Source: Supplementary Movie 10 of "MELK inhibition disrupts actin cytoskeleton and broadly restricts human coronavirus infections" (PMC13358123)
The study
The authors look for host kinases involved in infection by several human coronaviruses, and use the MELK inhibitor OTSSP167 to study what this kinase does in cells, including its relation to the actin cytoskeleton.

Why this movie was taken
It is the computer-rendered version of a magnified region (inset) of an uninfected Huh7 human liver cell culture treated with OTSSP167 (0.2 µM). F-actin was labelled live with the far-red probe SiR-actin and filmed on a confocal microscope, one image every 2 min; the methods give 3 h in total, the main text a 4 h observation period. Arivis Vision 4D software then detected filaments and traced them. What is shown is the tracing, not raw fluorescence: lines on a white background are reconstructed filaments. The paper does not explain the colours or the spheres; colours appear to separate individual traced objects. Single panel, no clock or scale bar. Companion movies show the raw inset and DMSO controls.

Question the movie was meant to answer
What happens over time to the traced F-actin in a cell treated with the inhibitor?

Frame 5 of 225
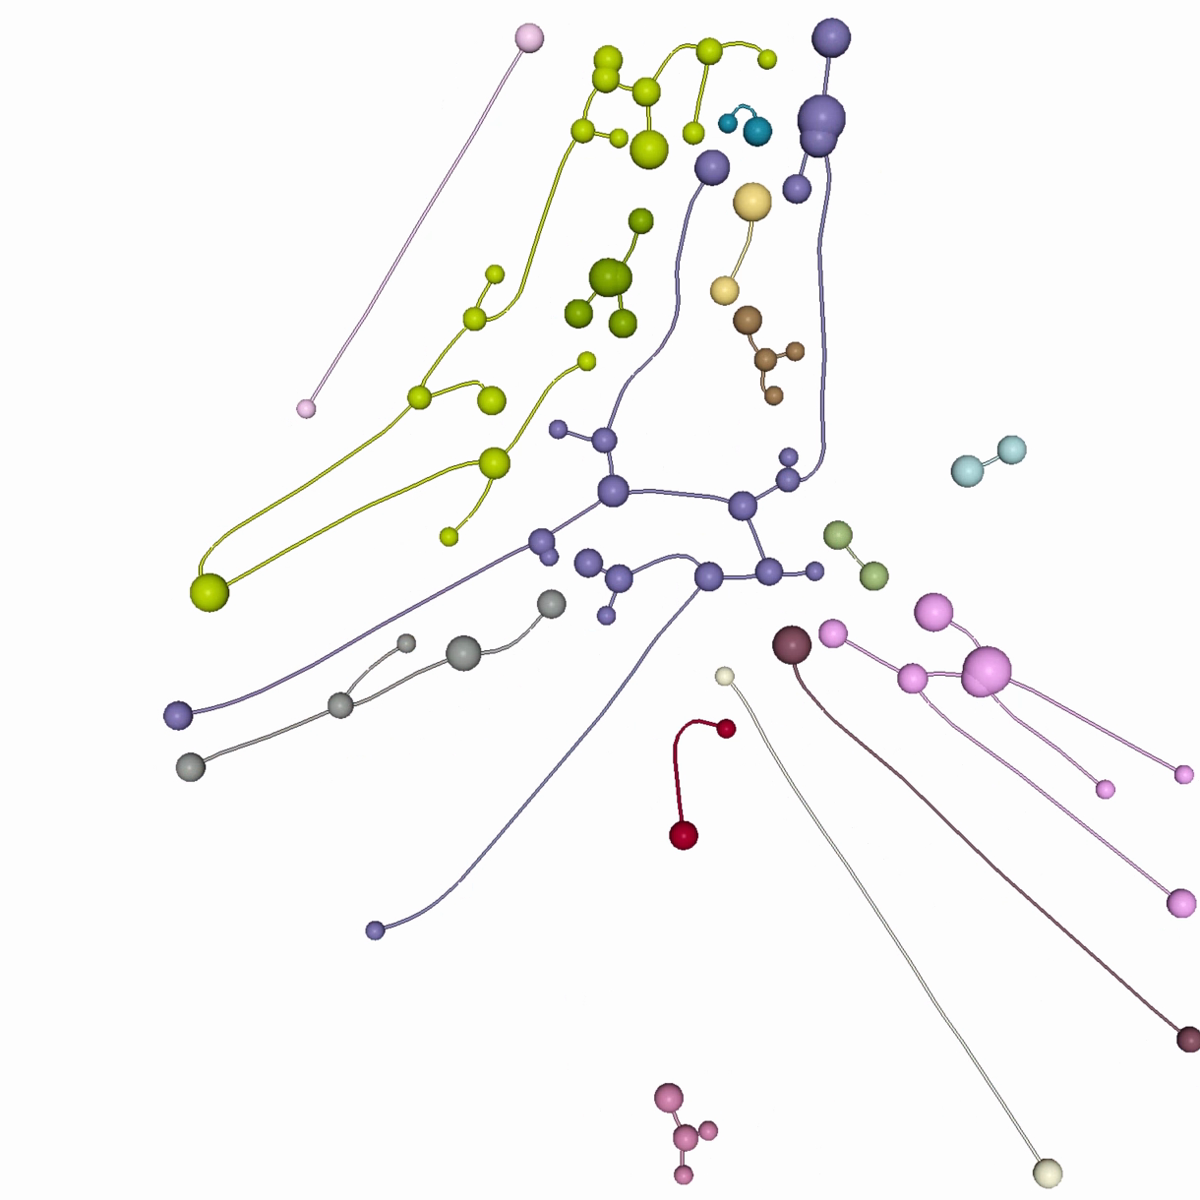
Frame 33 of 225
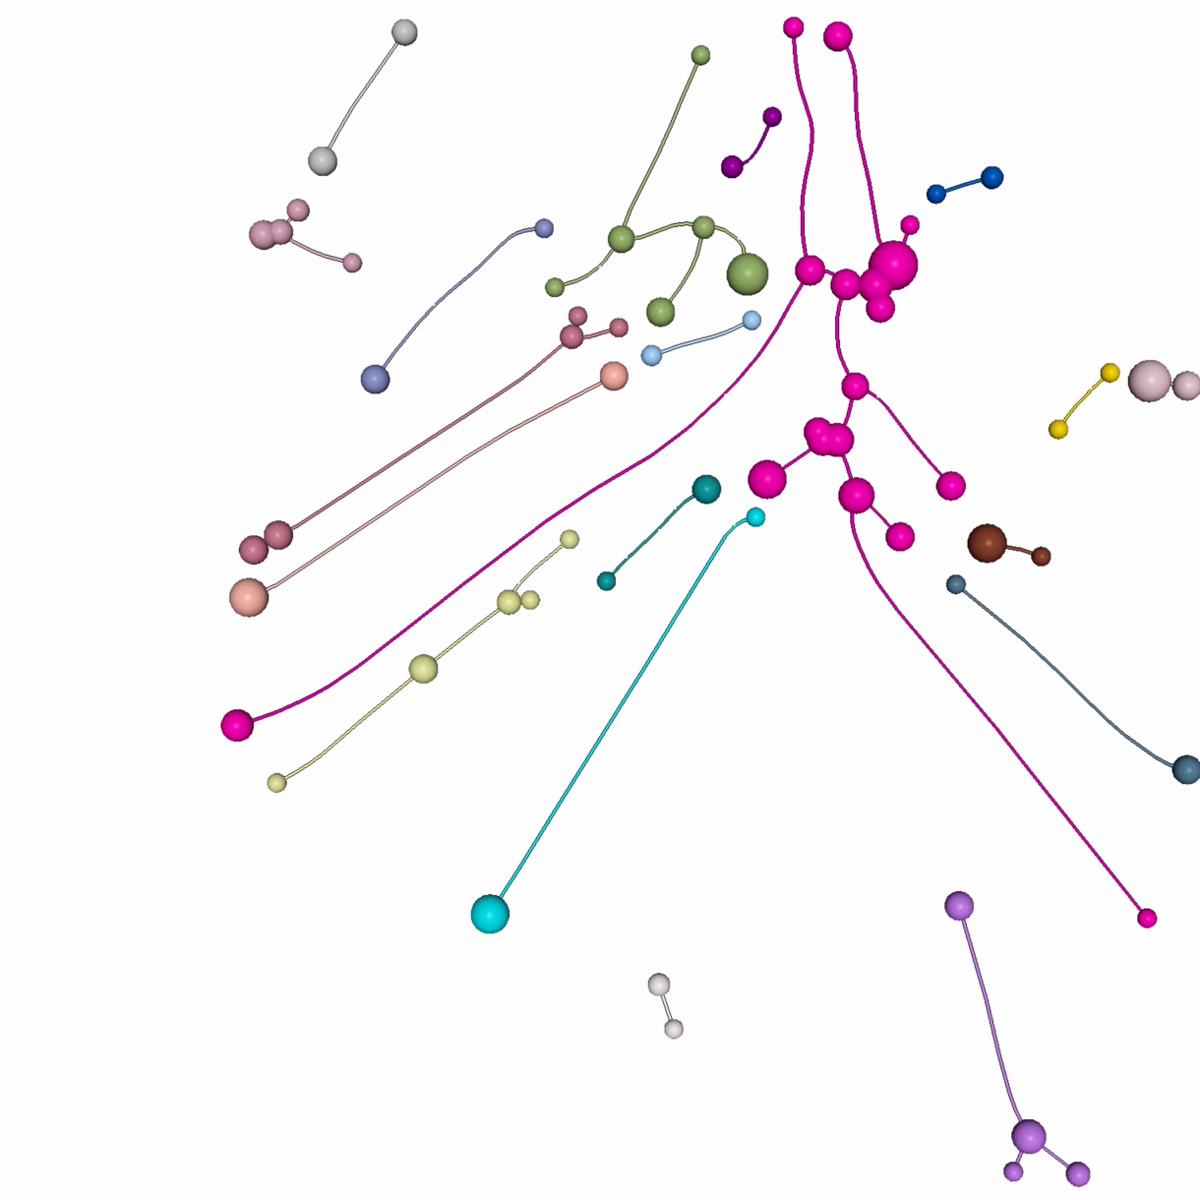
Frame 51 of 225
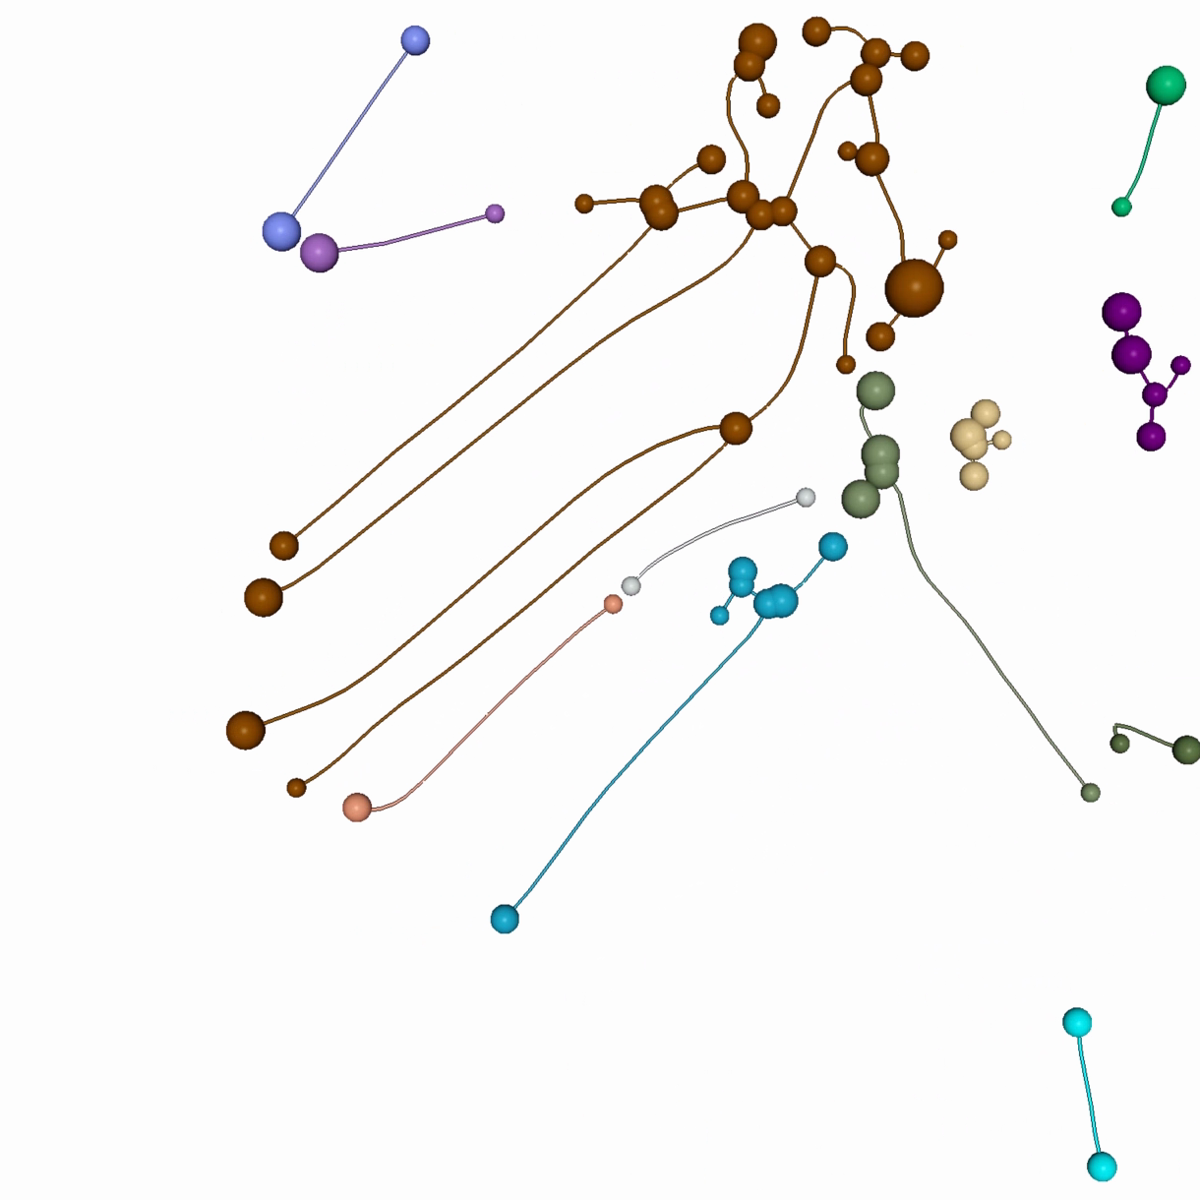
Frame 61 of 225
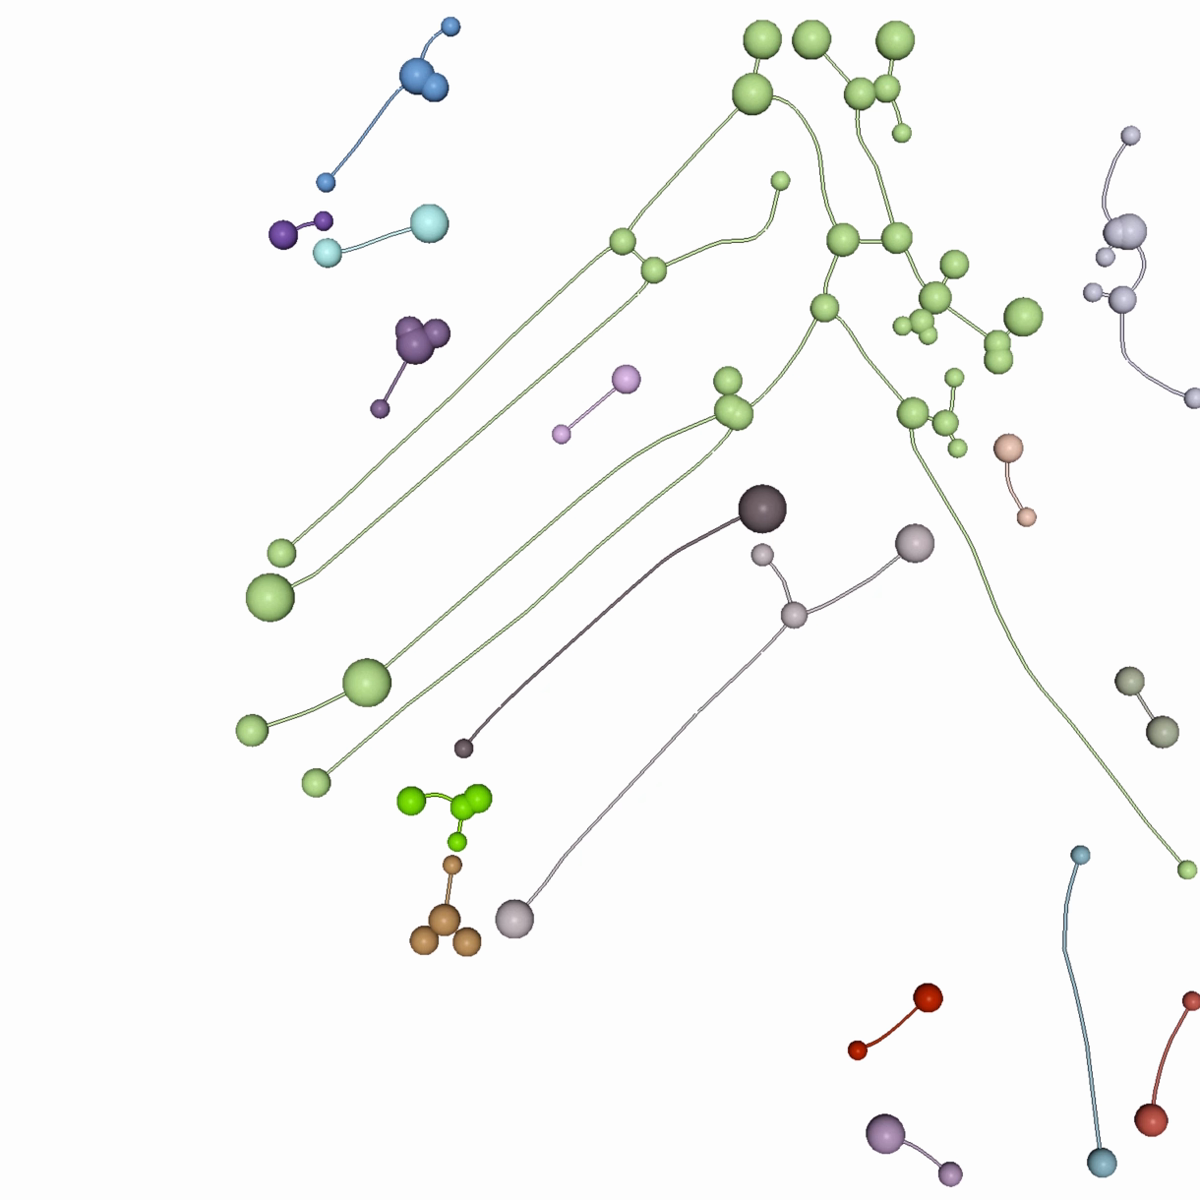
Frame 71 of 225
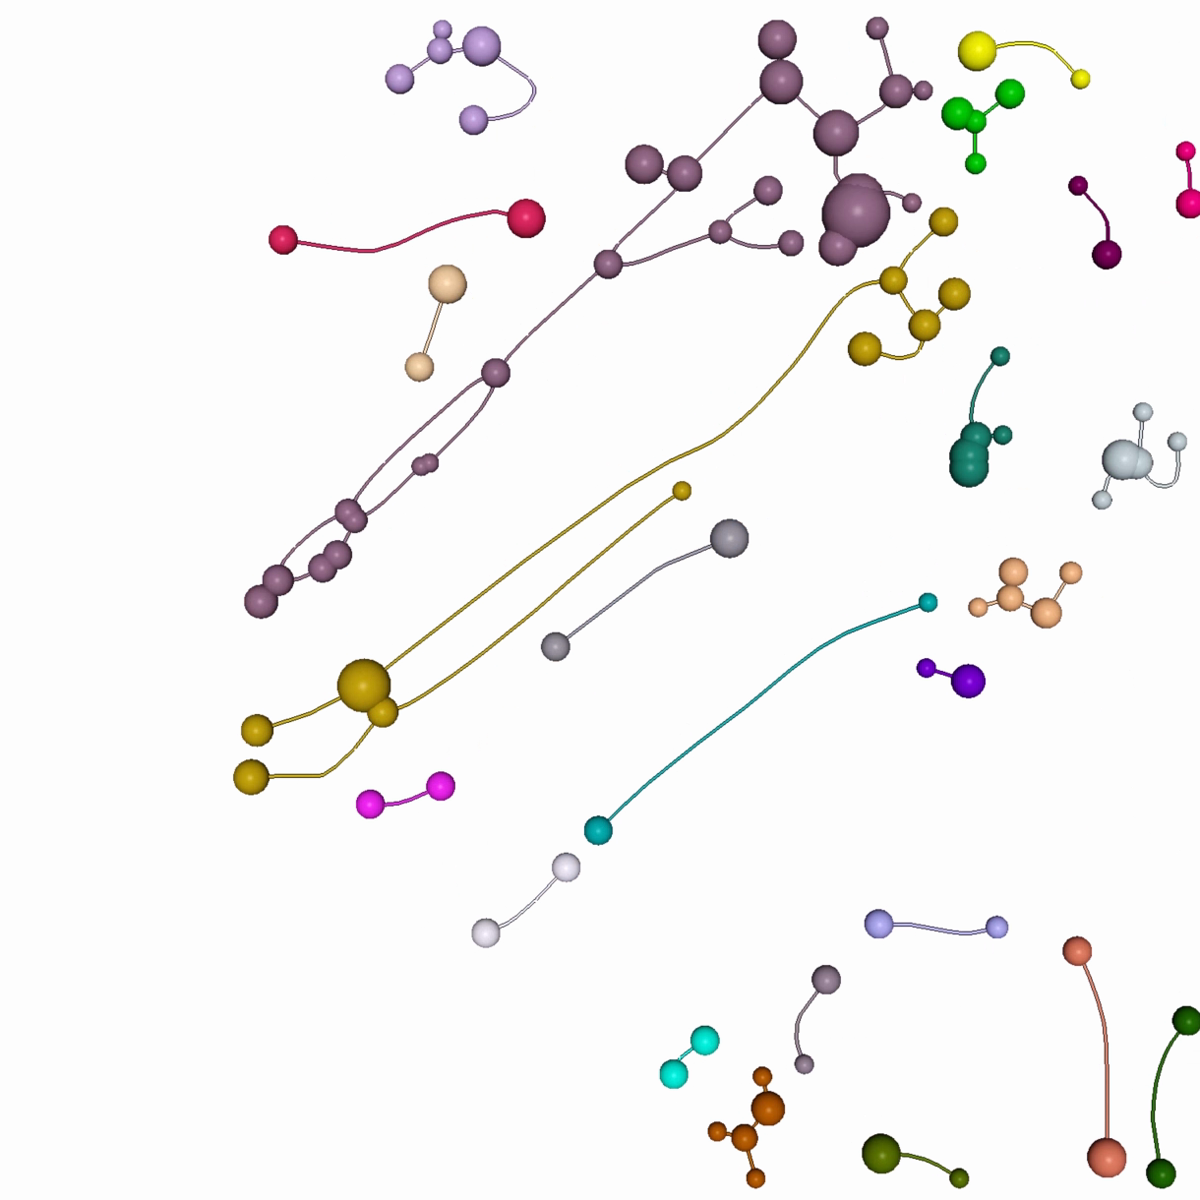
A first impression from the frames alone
Early compaction looks like one short coordinated step, not a gradual drift. Frames: between frames 17 and 23 (about 5 min at 2.5 frames per image), several changes coincide. The cross-connection at the base of the sheaf rises, the right fan loses its traced link to the hub, the left outer ends step inward by roughly 2-3% of the field, and the lowest left bundle loses its outermost stretch. The left ends hardly move from frame 5 to 17, move a little more by frame 30, then creep slowly. The long bundle ending near the lower edge on the right does not shift with them and moves slightly the other way, so a rigid field shift fits poorly. Inference: if the right fan detached from the hub, an unbalanced pull to the left and upward could compact the sheaf. The notes describe the outcome of the compaction but not this timing, and they favour whole-cell movement or drift. Other work: stress-fibre networks can reorganise quickly when one anchorage yields. Only two sampled images bracket the step, and the tracing may relabel crowded fibres.

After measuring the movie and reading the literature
Actin network tightens smoothly, not in one step
In the raw recording of this one drug-treated cell, the actin bundles pull together smoothly over about 25 minutes; the apparent sudden step came from comparing a few tracings whose links and ends change from image to image.

What cannot be tested comes first: there is one treated field and one cell, no second treated cell, and no myosin or traction readout. The conclusions below are about the timing of movement in this cell.

The first reader proposed that the actin sheaf tightens in one short step between frames 17 and 23, perhaps because the right fan lets go of the hub. Each rendered image could be matched to a raw image of the full-field movie (26 of 26), placing the window between 12 and 18 min with two images in between.

The tightening is real. In the raw movie a concave arc at the base of the sheaf climbs about 5 um between 6 and 24 min while the sheaf narrows and brightens. The left neighbour stays fixed within a pixel, so it is not stage drift. The reader was right on both points.

The step is not supported. The arc rises fastest before the window and slows through it: 6.3, 4.3 and 2.7 px per image before, during and after. Both tracked left ends creep in steadily; the largest step that fits is about 0.1 um, and a synthetic step of the claimed size was recovered. Field-wide motion has no burst.

The coinciding changes are largely tracing effects. One traced end jumps by up to about 25 rendered px between images, close to the claimed shift. The traced hub-to-fan link comes and goes, whereas in the raw movie hub and fan are joined by bright actin in 20 of 20 images, and an artificial cut was detected. The outer stretch of the lowest left bundle is gone by the next image. The proposed trigger therefore lacks its first event.

Some measurements lean the other way. Both left ends advance 1.4-1.5 px at image 6-7, twice their median. Intensity beside the hub falls 25% at image 5-6 and in the fan 17% at image 8-9. One separate bundle below the fan is parted from the hub from about image 4-7. Gradual strand loss may therefore contribute, but not as a step.

The paper already reports rapid aggregation followed by depolymerization, and Fig. 4d shows the compacted sheaf at 20 min. Supplementary Fig. 7h shows filamentous beta-actin unchanged at 1 h, which fits rearrangement before net loss. Arc flow and fusion are established in U2OS cells (PMC4714978). New here is only a rate for one arc. No comparable collapse was seen by eye in 2 DMSO movies. Whether myosin drives the retraction, and whether MELK or another OTSSP167 target is responsible, is untested.

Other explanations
1) Fan detachment gives a sudden unbalanced pull: about 3%. For: 25% fall beside the hub at image 5-6, 17% fall in the fan at image 8-9, one lower bundle parted from the hub. Against: fan joined in 20 of 20 images, arc rising from image 3 and fastest before the window. Gradual loss of single strands adding to the pull is not excluded, but would not give a step. 2) Rigid drift: about 2%; left neighbour fixed within 1 px. 3) Small real slip of the left adhesions at image 6-7, about 0.1 um: about 20% as a minor event on top of smooth motion; two ends moving together could also share scan jitter. 4) Probe loading or brightness: explains some brightening (field mean 13.8 to 24.9 by image 14), not displacement of a ridge.

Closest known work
Nearest for this cell: PMC13358123 (source; passages, Fig. 4 and Supplementary Fig. 7 opened): same recording; reports rapid aggregation then depolymerization; no displacement rate or step. Nearest for the process: PMC4714978 (passages opened): transverse arcs flow centripetally and fuse into thicker contractile bundles pulling on adhesions, in U2OS cells without MELK inhibition. PMC7693753 (passages opened): SiR-actin live imaging of stress-fibre loss over 120 min under the ROCK inhibitor netarsudil; no early compaction step in the passages read. PMC4833387 (abstract only): OTSSP167 has off-target kinases. Left as new: only a rate for one arc in one cell.

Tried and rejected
Phase correlation of textured regions: shifts clustered near 0 and 2 px, so used only for the fixed neighbour. Half-maximum edge tracking of the low-left adhesion hopped between structures; replaced by a blob peak. Automatic hub-fan link tests on the tracing, by component and by colour, were ambiguous; the sequence was read by eye from a check. A fixed intensity patch beside the hub confounds fading with the hub moving away, so a path-continuity test was added. Inset raw movie has only 37 images; the full field with 91 was used. DMSO optical flow (median 0.77-1.05) is lower than treated (1.04-1.51), but layouts and drift differ, so not used as a drug effect.

